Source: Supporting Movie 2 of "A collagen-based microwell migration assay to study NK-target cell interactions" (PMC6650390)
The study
The authors embed human natural killer (NK) cells, isolated from blood donors and cultured with IL-2, together with human leukaemia K562 target cells in a type I collagen gel inside small microchip wells (450 µm sides, 300 µm deep). They image the wells for hours to study NK cell migration and NK-target interactions in 3D.

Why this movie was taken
It is one of two movies cited for contacts between NK and target cells in the gel. NK cells carry Calcein red-orange (red) and K562 cells Calcein green (green). Calcein labels the cytosol of living cells; the authors use loss of green as a readout of target cell death. The collagen is not shown. The movie is a single perspective view of a 3D rendering with a white reference grid, from confocal stacks of 36-39 sections (voxels about 1.1 × 1.1 × 8 µm, coarser in depth), taken every 2 min. The printed clock runs from 0 to 304 min. Scale bar 10 µm.

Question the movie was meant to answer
How do NK cells and target cells behave in the 3D gel, do they come into contact, and what happens to each afterwards?

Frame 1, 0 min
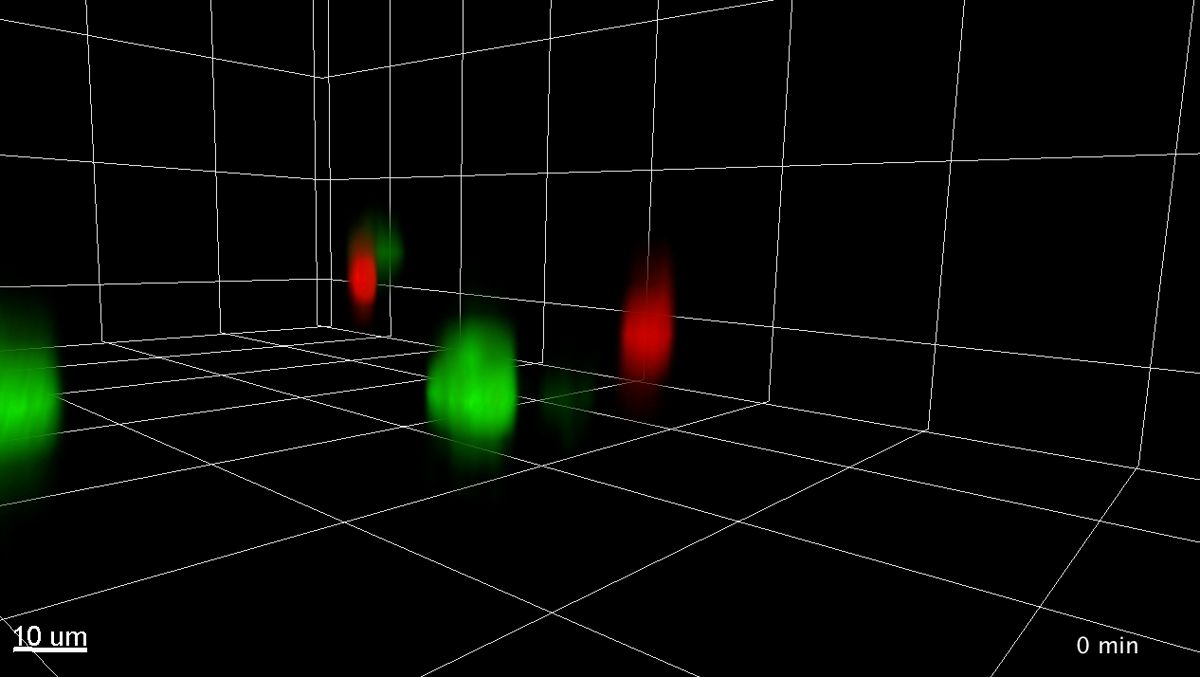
Human NK cells and K562 leukaemia cells share a collagen gel here, so each killer must find its prey by crawling through a fibre mesh. In other work, IL-2-activated NK cells move through collagen in an amoeboid way, squeezing through pores with little adhesion. K562 cells carry almost no MHC class I, so they barely engage the NK cell's inhibitory receptors, while their ligands for receptors such as NKG2D favour attack. A productive contact becomes an immune synapse, where perforin and granzymes are released. A target whose membrane then fails would lose its cytosolic calcein, and the experiment follows that loss alongside NK migration and contact.

At the start, two NK cells are in view. The nearer one stands apart from the brightly loaded central K562 cell, which is wider and has retained its dye, so its membrane is probably intact. A second bright target lies at the edge of the view. The distant NK cell appears beside a weakly labelled target, but a single perspective cannot show whether they touch. A very faint calcein body lies between the central target and nearer NK cell; it could be a poorly loaded, damaged or already dying cell. The vertical stretching reflects coarse depth sampling, so it says nothing about polarity.

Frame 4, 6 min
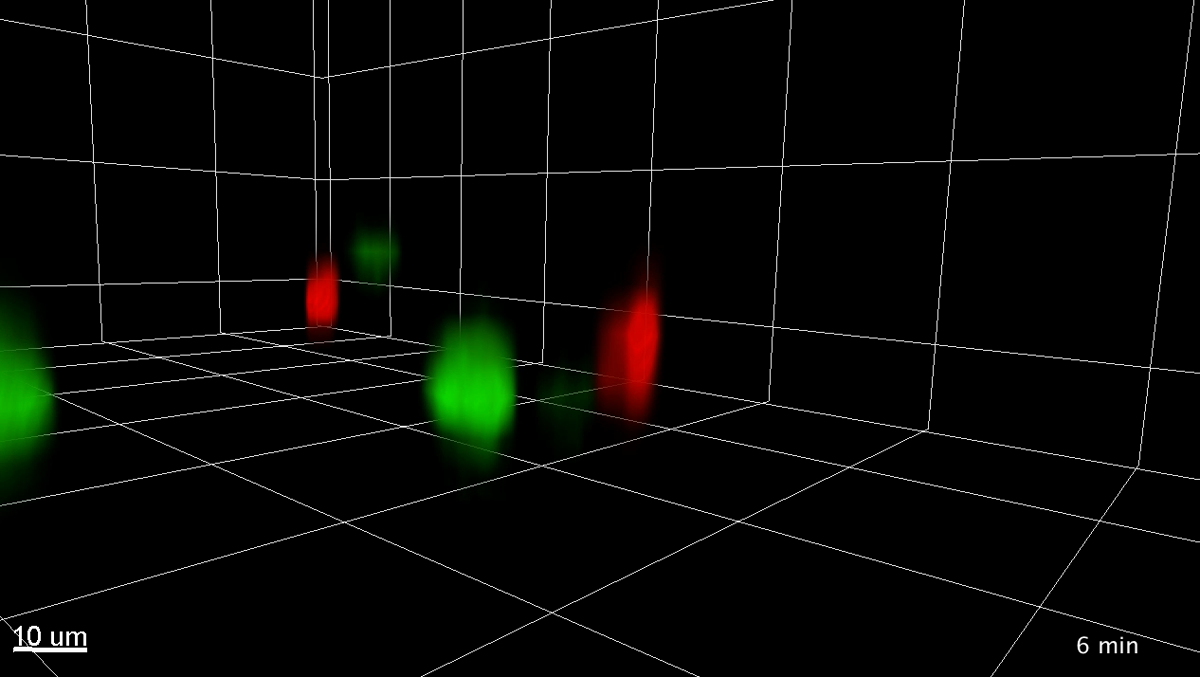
The NK cells are searching while the K562 cells stay essentially in place, so encounters here depend mainly on the killers' own motility. The distant NK cell leaves its weakly labelled neighbour, most clearly after 2 min, and a gap separates them by 6 min. If they had touched, the contact did not hold. The target still keeps its faint calcein, so there is no sign of lysis, though a lethal hit could precede dye loss by many minutes.

The nearer NK cell barely advances at first, then by 6 min spreads a broad, dimmer lobe toward the faint calcein body and the central K562 cell, with its brighter bulk behind. This is probably an actin-driven leading protrusion, dimmer because it holds a thinner layer of cytosol, with myosin contraction likely to bring the cell body after it. One extension does not establish chemotaxis, and overlap with the faint body in this view would not prove contact. The central target retains its dye.

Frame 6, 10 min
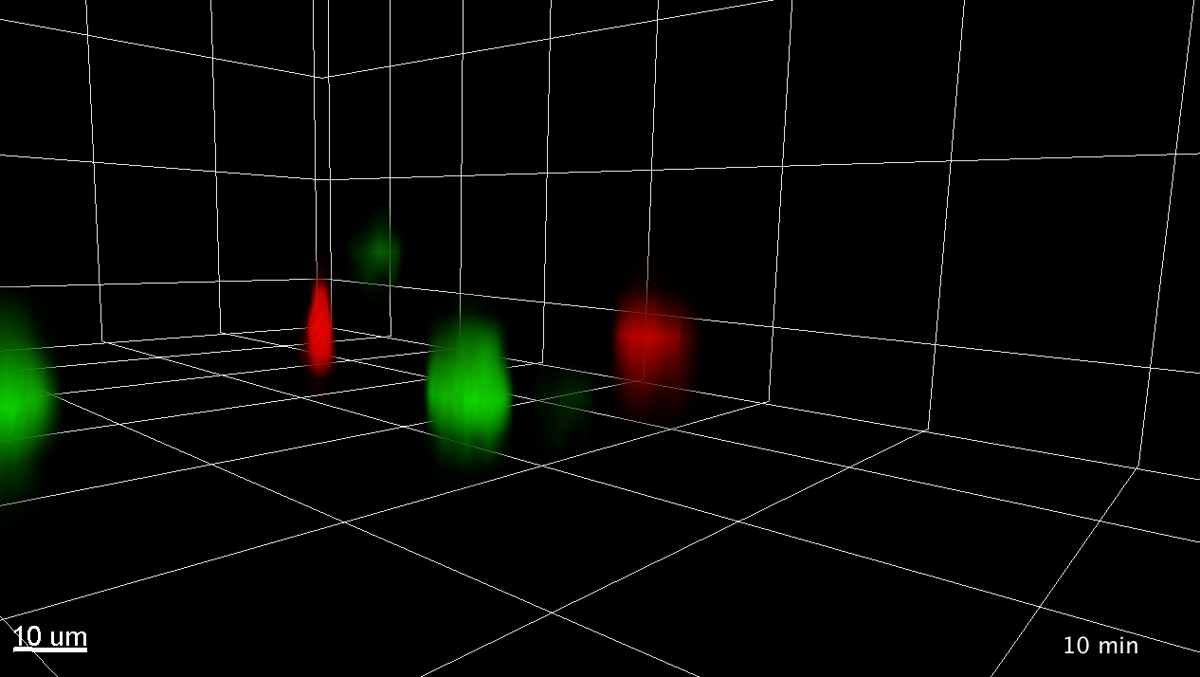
The nearer NK cell appears to abandon its extension toward the targets. The dim lobe is still out at 8 min, but by 10 min it has gone, and the cell is broader and shifted away from the faint calcein body and the central K562 cell. The lobe therefore did not set the direction of travel, which weakens my earlier reading of it as a leading protrusion. More likely it was a transient probe, with actin then building a new front elsewhere, as amoeboid cells often do when testing pores. Its dimmer cytosol probably reflects spreading or turning relative to the view rather than dye leakage.

The distant NK cell continues away from its weakly labelled neighbour and becomes slimmer by 10 min, perhaps squeezing through a narrow pore, though rotation could look the same. Neither NK cell shows a sustained contact, and the targets show no clear calcein loss, so search continues without detectable killing.

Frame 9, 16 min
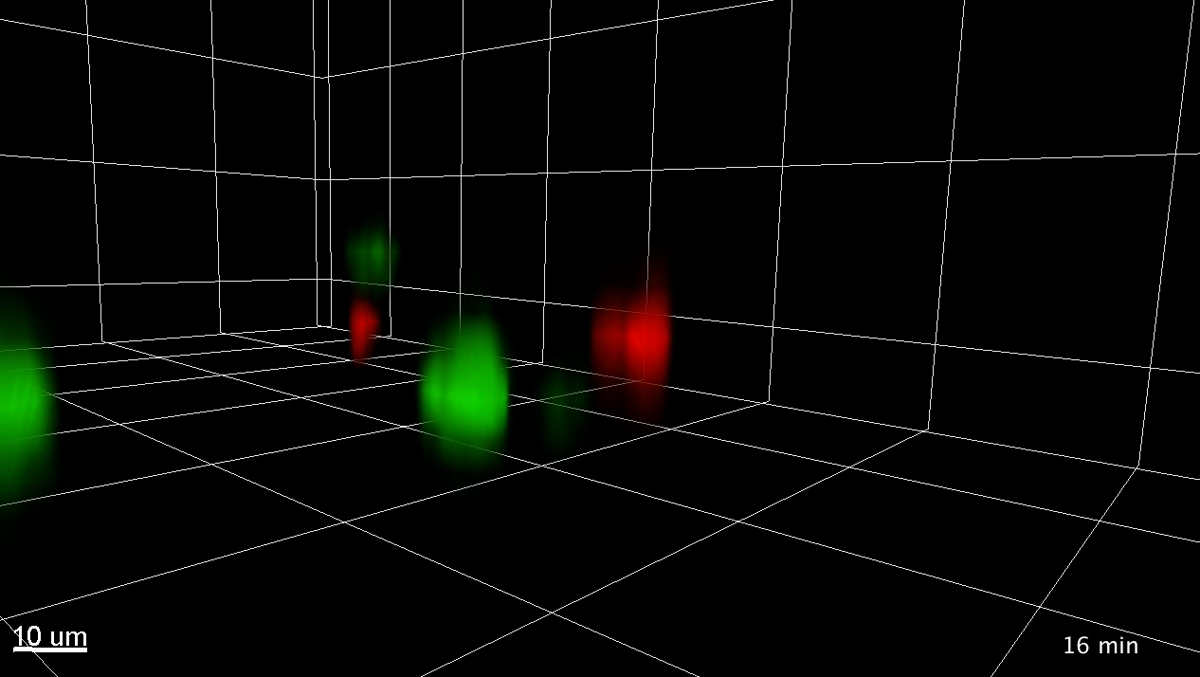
The distant NK cell reverses course and comes back toward the weakly labelled K562 neighbour it had left. At 12 min it puts out a dimmer lobe on its target-facing side, and by 14 to 16 min its body has moved that way. Here the protrusion does predict travel, consistent with actin building a new front and the rear following. The cell ends just below the target in this view, but they may still be separated in depth, so contact is not established. Its smaller outline probably reflects compaction or turning. The return could be a response to the target or simply a random turn in the mesh.

The nearer NK cell narrows by 12 min, then by 16 min extends a second dim lobe toward the faint body and central K562 cell while its bright bulk stays put. Repeated probing on that side remains weak evidence for attraction. The K562 cells, including the faint one, retain calcein, so no lysis is apparent.

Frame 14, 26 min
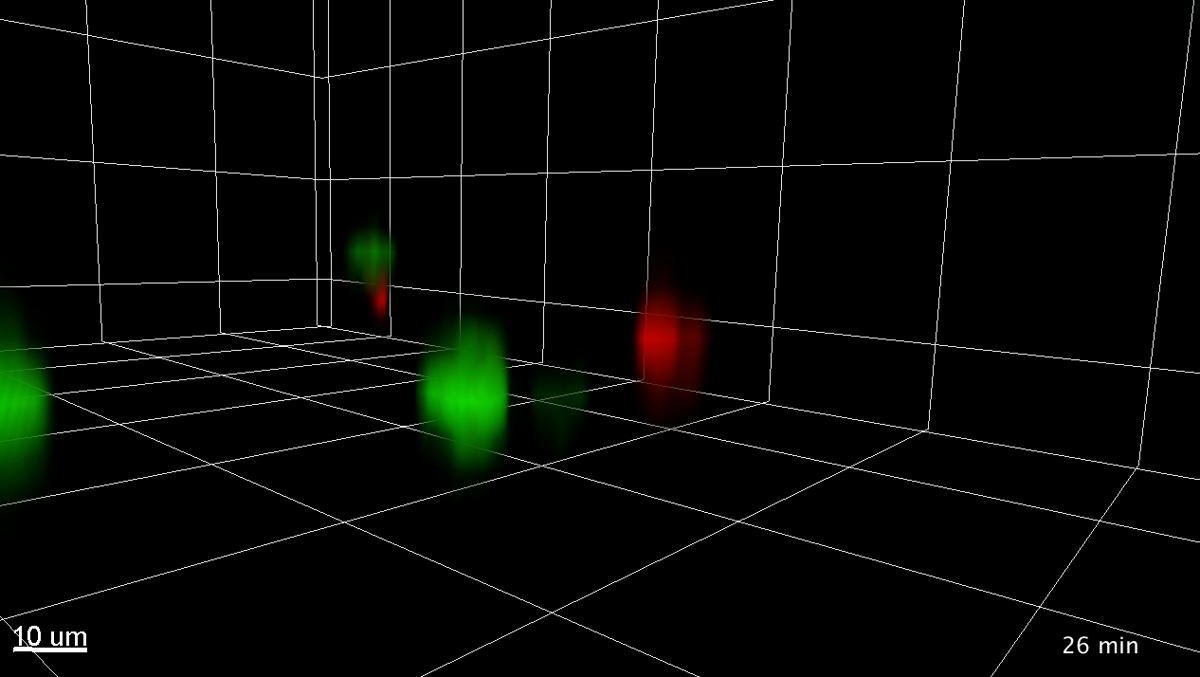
The distant NK cell follows through on its return and reaches the margin of the weakly labelled K562 cell, making this the strongest candidate yet for a contact. It is compact until 20 min, then stretches toward the target at 22 min and slides up until its tip overlaps the target's lower edge by 26 min. Actin at that tip could now be starting a synapse, but the cell might equally be passing behind the target. Its shrinking outline fits turning, squeezing or partial hiding by the K562 cell. The target keeps its calcein, so even a real contact has not yet breached its membrane.

The nearer NK cell shares its cytosol almost equally between two lobes at 20 min, as if competing fronts were pulling, then draws into one compact body by 22 min, away from the targets. By 26 min a dim lobe extends on the opposite side. This weakens the case for attraction and favours undirected probing. The other K562 cells show no sustained dye loss.

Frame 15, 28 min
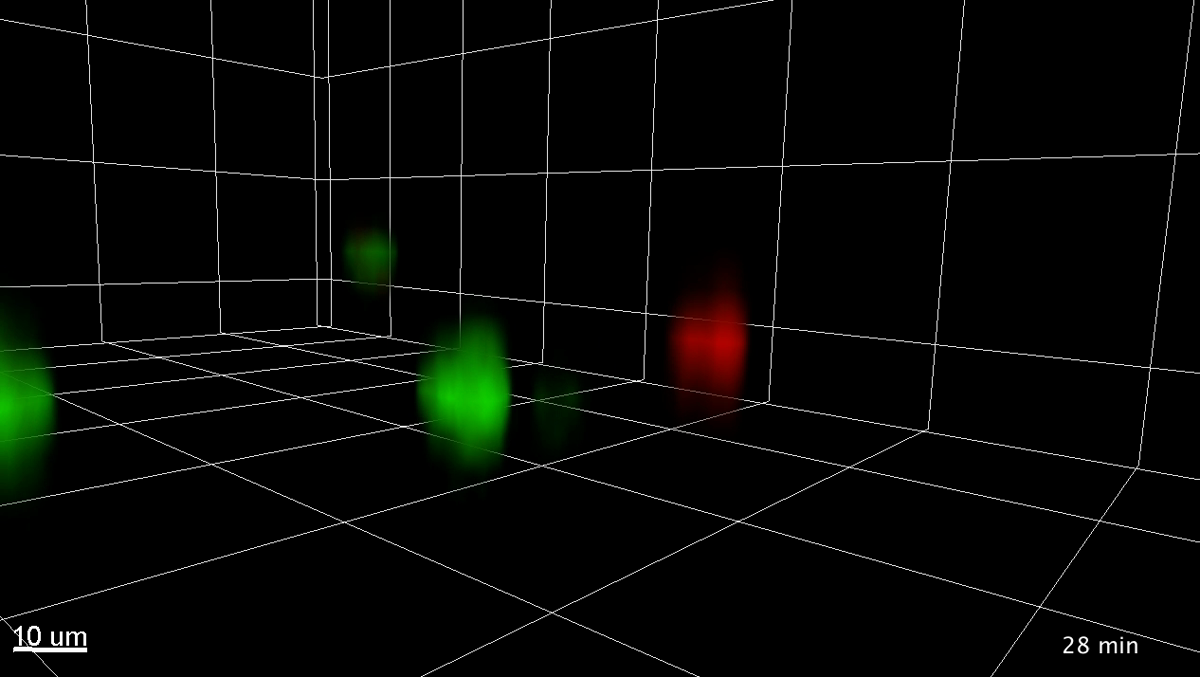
The distant NK cell now overlaps the weakly labelled K562 cell along nearly its whole height. The tail that hung below the target at 26 min is gone, and the NK calcein has thinned to a faint smear running from the target's upper shoulder to its lower corner, at less than a third of its previous total. This could be a killer flattening onto its target as a synapse forms, but an NK cell stretched out while sliding behind the target would look the same. Continued association over the next frames would favour contact, whereas prompt re-emergence on another side would suggest passage. The target keeps its outline and its calcein, so its membrane has not detectably failed.

The nearer NK cell commits to the lobe it had put out away from the targets: its bright bulk shifts about 6 µm that way and fills the former dim lobe. Here the protrusion became a true front, with cytosol flowing in, probably pushed by rear contraction. The cell thus widens its distance from the faint body and the central K562 cell, which retains its dye.

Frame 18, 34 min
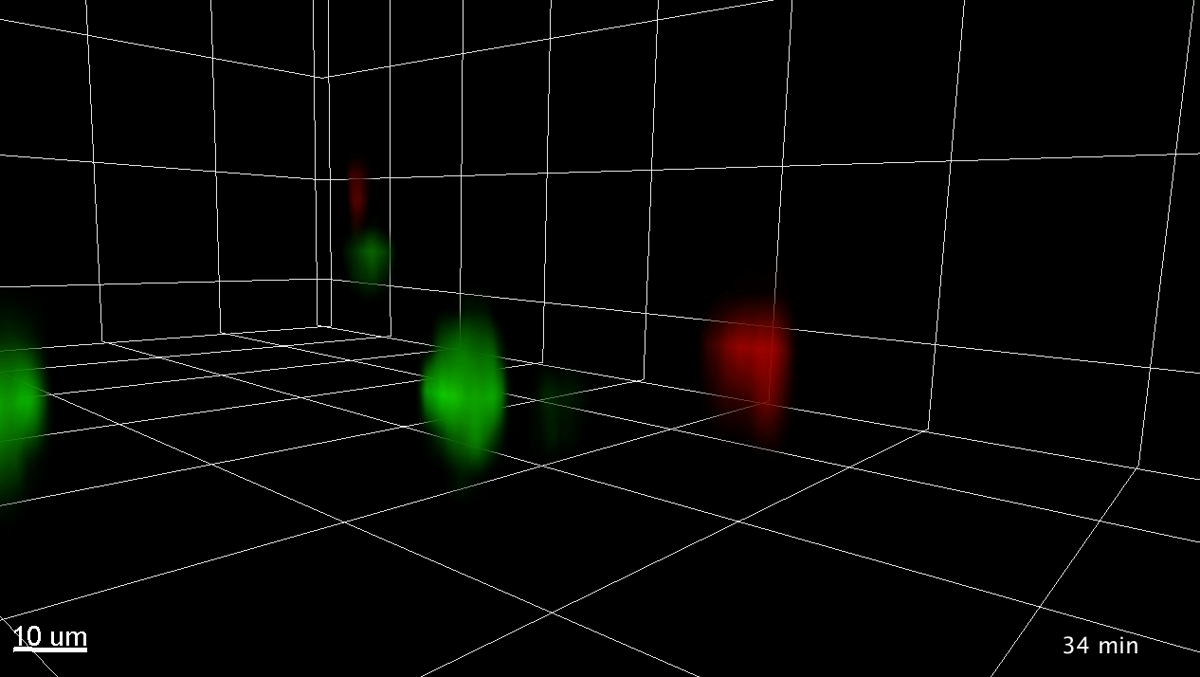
The distant NK cell passes its weakly labelled K562 neighbour instead of settling on it. It re-emerges at 30 min, still overlapping the target's upper flank, then climbs until by 34 min it is a slim streak with its lower end just above the target. That prompt exit is what I said would favour passage, so the fading at 28 min was probably the NK cell hidden behind the target, not flattening onto it. A brief touch remains possible, and its trailing end could still be tethered. The narrow outline fits a cell threading a pore, though turning could look similar. The target keeps its calcein; a hit without membrane failure cannot be excluded.

The nearer NK cell keeps retreating from the central K562 cell in repeated shape cycles: it rounds up by 30 min, elongates as it shifts by 32 min, then broadens by 34 min. This suggests alternating contraction and spreading, with modest net travel. The other targets retain their dye.

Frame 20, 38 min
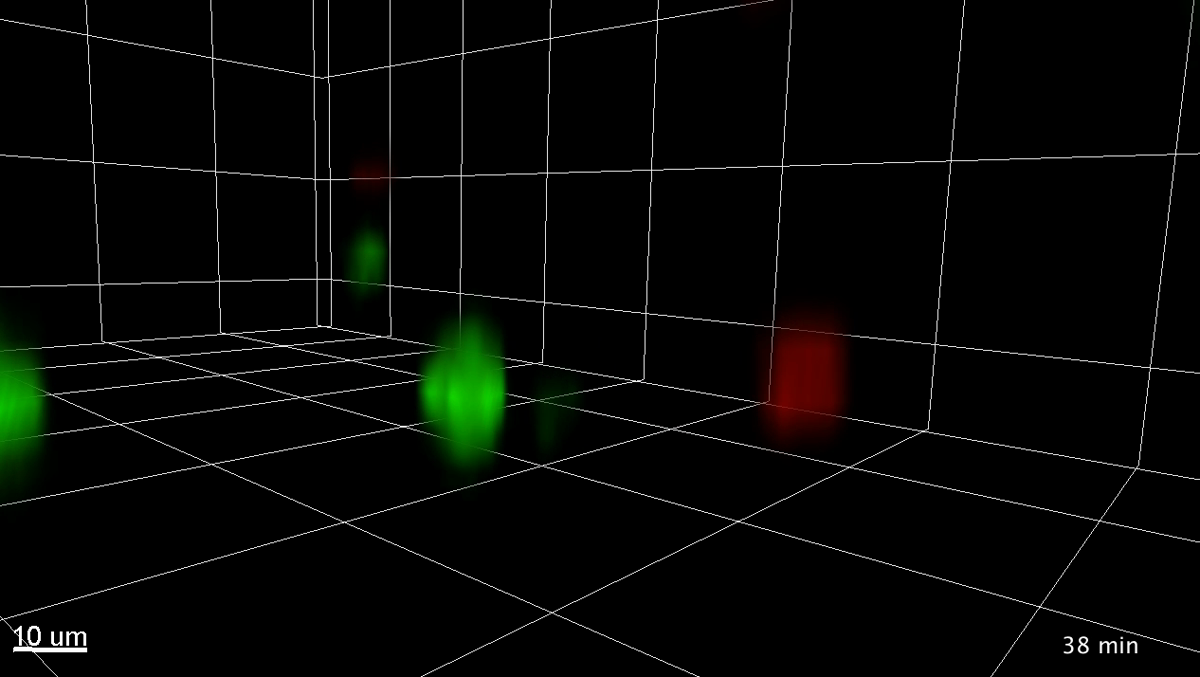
The distant NK cell breaks away from its weakly labelled K562 neighbour. Its lower end lifts clear by 36 min, and by 38 min a dark gap separates the two, which argues against the trailing tether I considered. The NK cell also changes from a slim upright streak to a short, wider, dim patch, probably by retracting its rear and re-spreading or turning, since most of its height is lost while it barely climbs. The target narrows by 38 min but keeps its calcein, so this looks more like a shape change than lysis.

The nearer NK cell now makes persistent headway away from the central K562 cell, moving several micrometres in two similar steps. It narrows at 36 min, then widens and dims at 38 min, consistent with contraction followed by spreading into a thinner layer, although dye loss cannot be excluded from one frame. A very faint trace of NK dye at the top of the view may be a third killer arriving. The other targets hold their dye.

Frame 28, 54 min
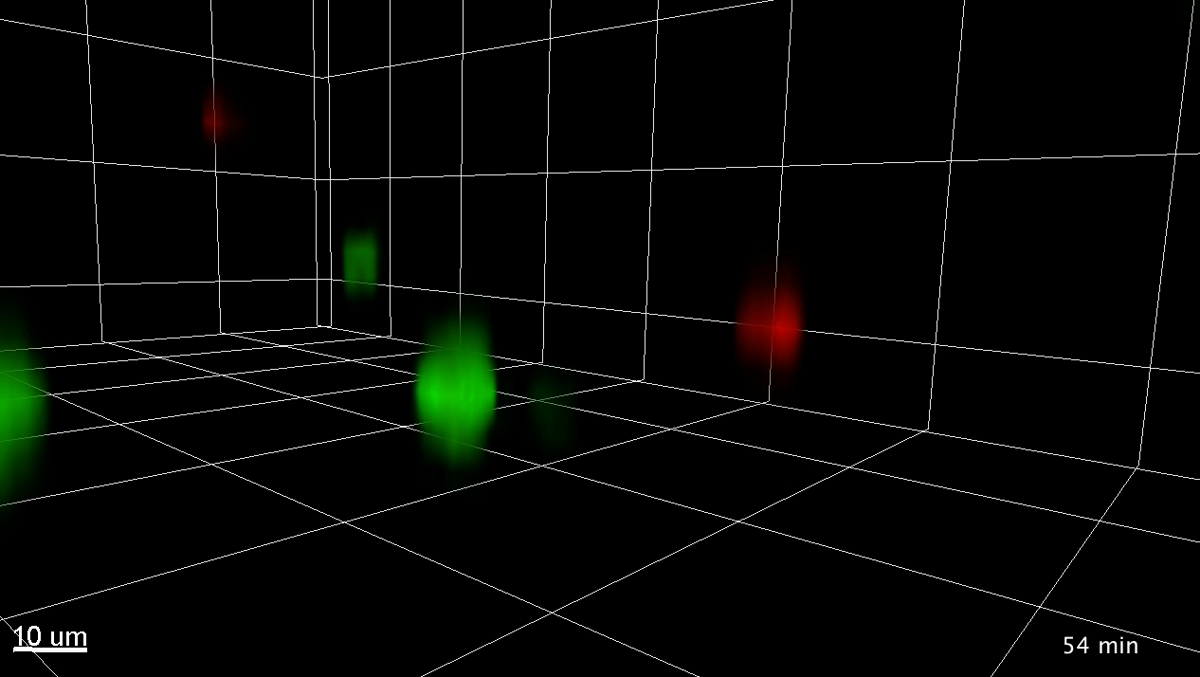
The distant NK cell leaves its weakly labelled K562 neighbour for good over this interval, travelling on in a fairly persistent run. It is a slim upright streak above the target at 40 min, nearly fades at 44 min and again at 50 min, and meanwhile moves steadily sideways, then upward. The fading probably reflects thinning, turning or a position between the coarse optical sections, since its calcein signal recovers each time. The target still holds its dye about 20 min after the NK cell passed, so that encounter shows no sign of a lethal hit, although slower apoptosis could still follow.

The nearer NK cell regains a bright, narrow profile at 40 min, so its dimming at 38 min was spreading or turning, not dye loss. It then stops retreating and moves up or deeper into the gel, compacts by 52 min, and by 54 min extends a dim lobe toward the central K562 side. Earlier lobes there failed, so this is not yet pursuit. The possible third killer does not reappear, and the other targets remain intact by calcein.

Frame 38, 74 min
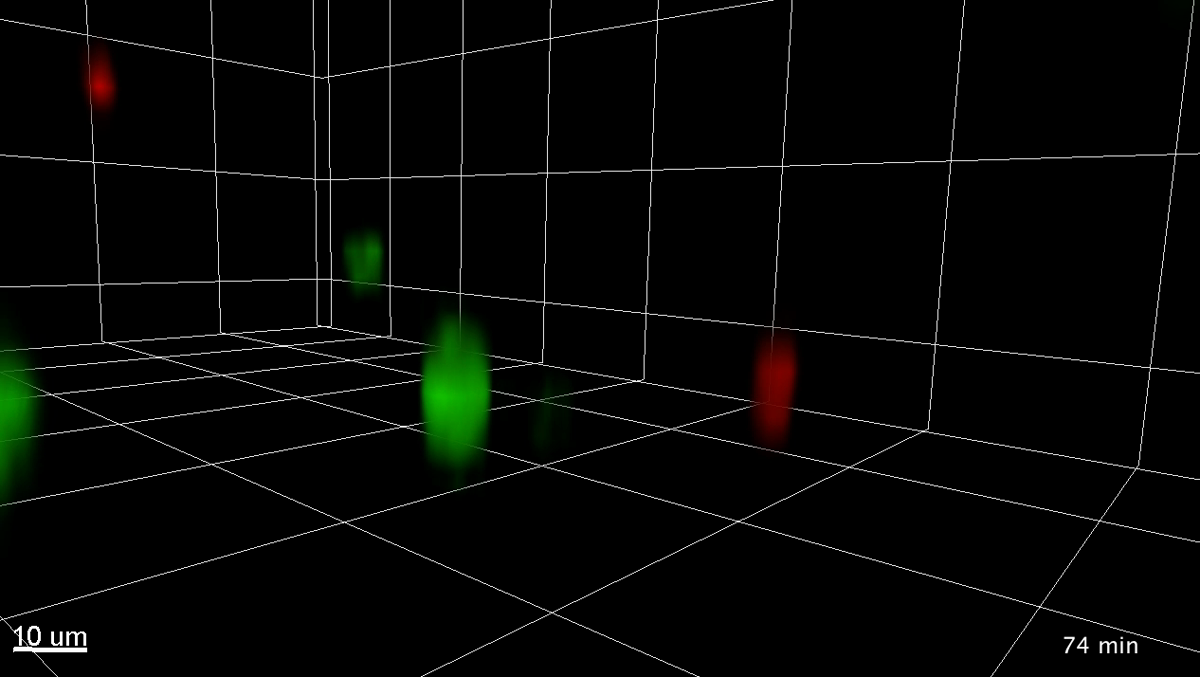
Both NK cells keep searching without engaging a target. The nearer one moves its bulk a few micrometres toward the central K562 cell by 58 min, into the space its dim lobe had occupied, so that protrusion did become a front. The advance then stalls: the cell narrows and sinks between 60 and 64 min, broadens, and by 70 min divides its cytosol between two lobes. By 74 min it is one slim body, lower and back on the side away from the target. Probably two fronts competed and the outward one won, again favouring local probing of the mesh over sustained pursuit.

The distant NK cell almost fades at 58 min, yet continues away from its former neighbour until about 68 min, then turns slightly back. Its calcein is bright again by 72 min, so the fading was not leakage; thinning, turning or falling between the coarse optical sections could each explain it. That neighbour still holds calcein about 40 min after the NK cell passed, further weakening the case for a lethal hit. The other targets also persist, including the very faint body.

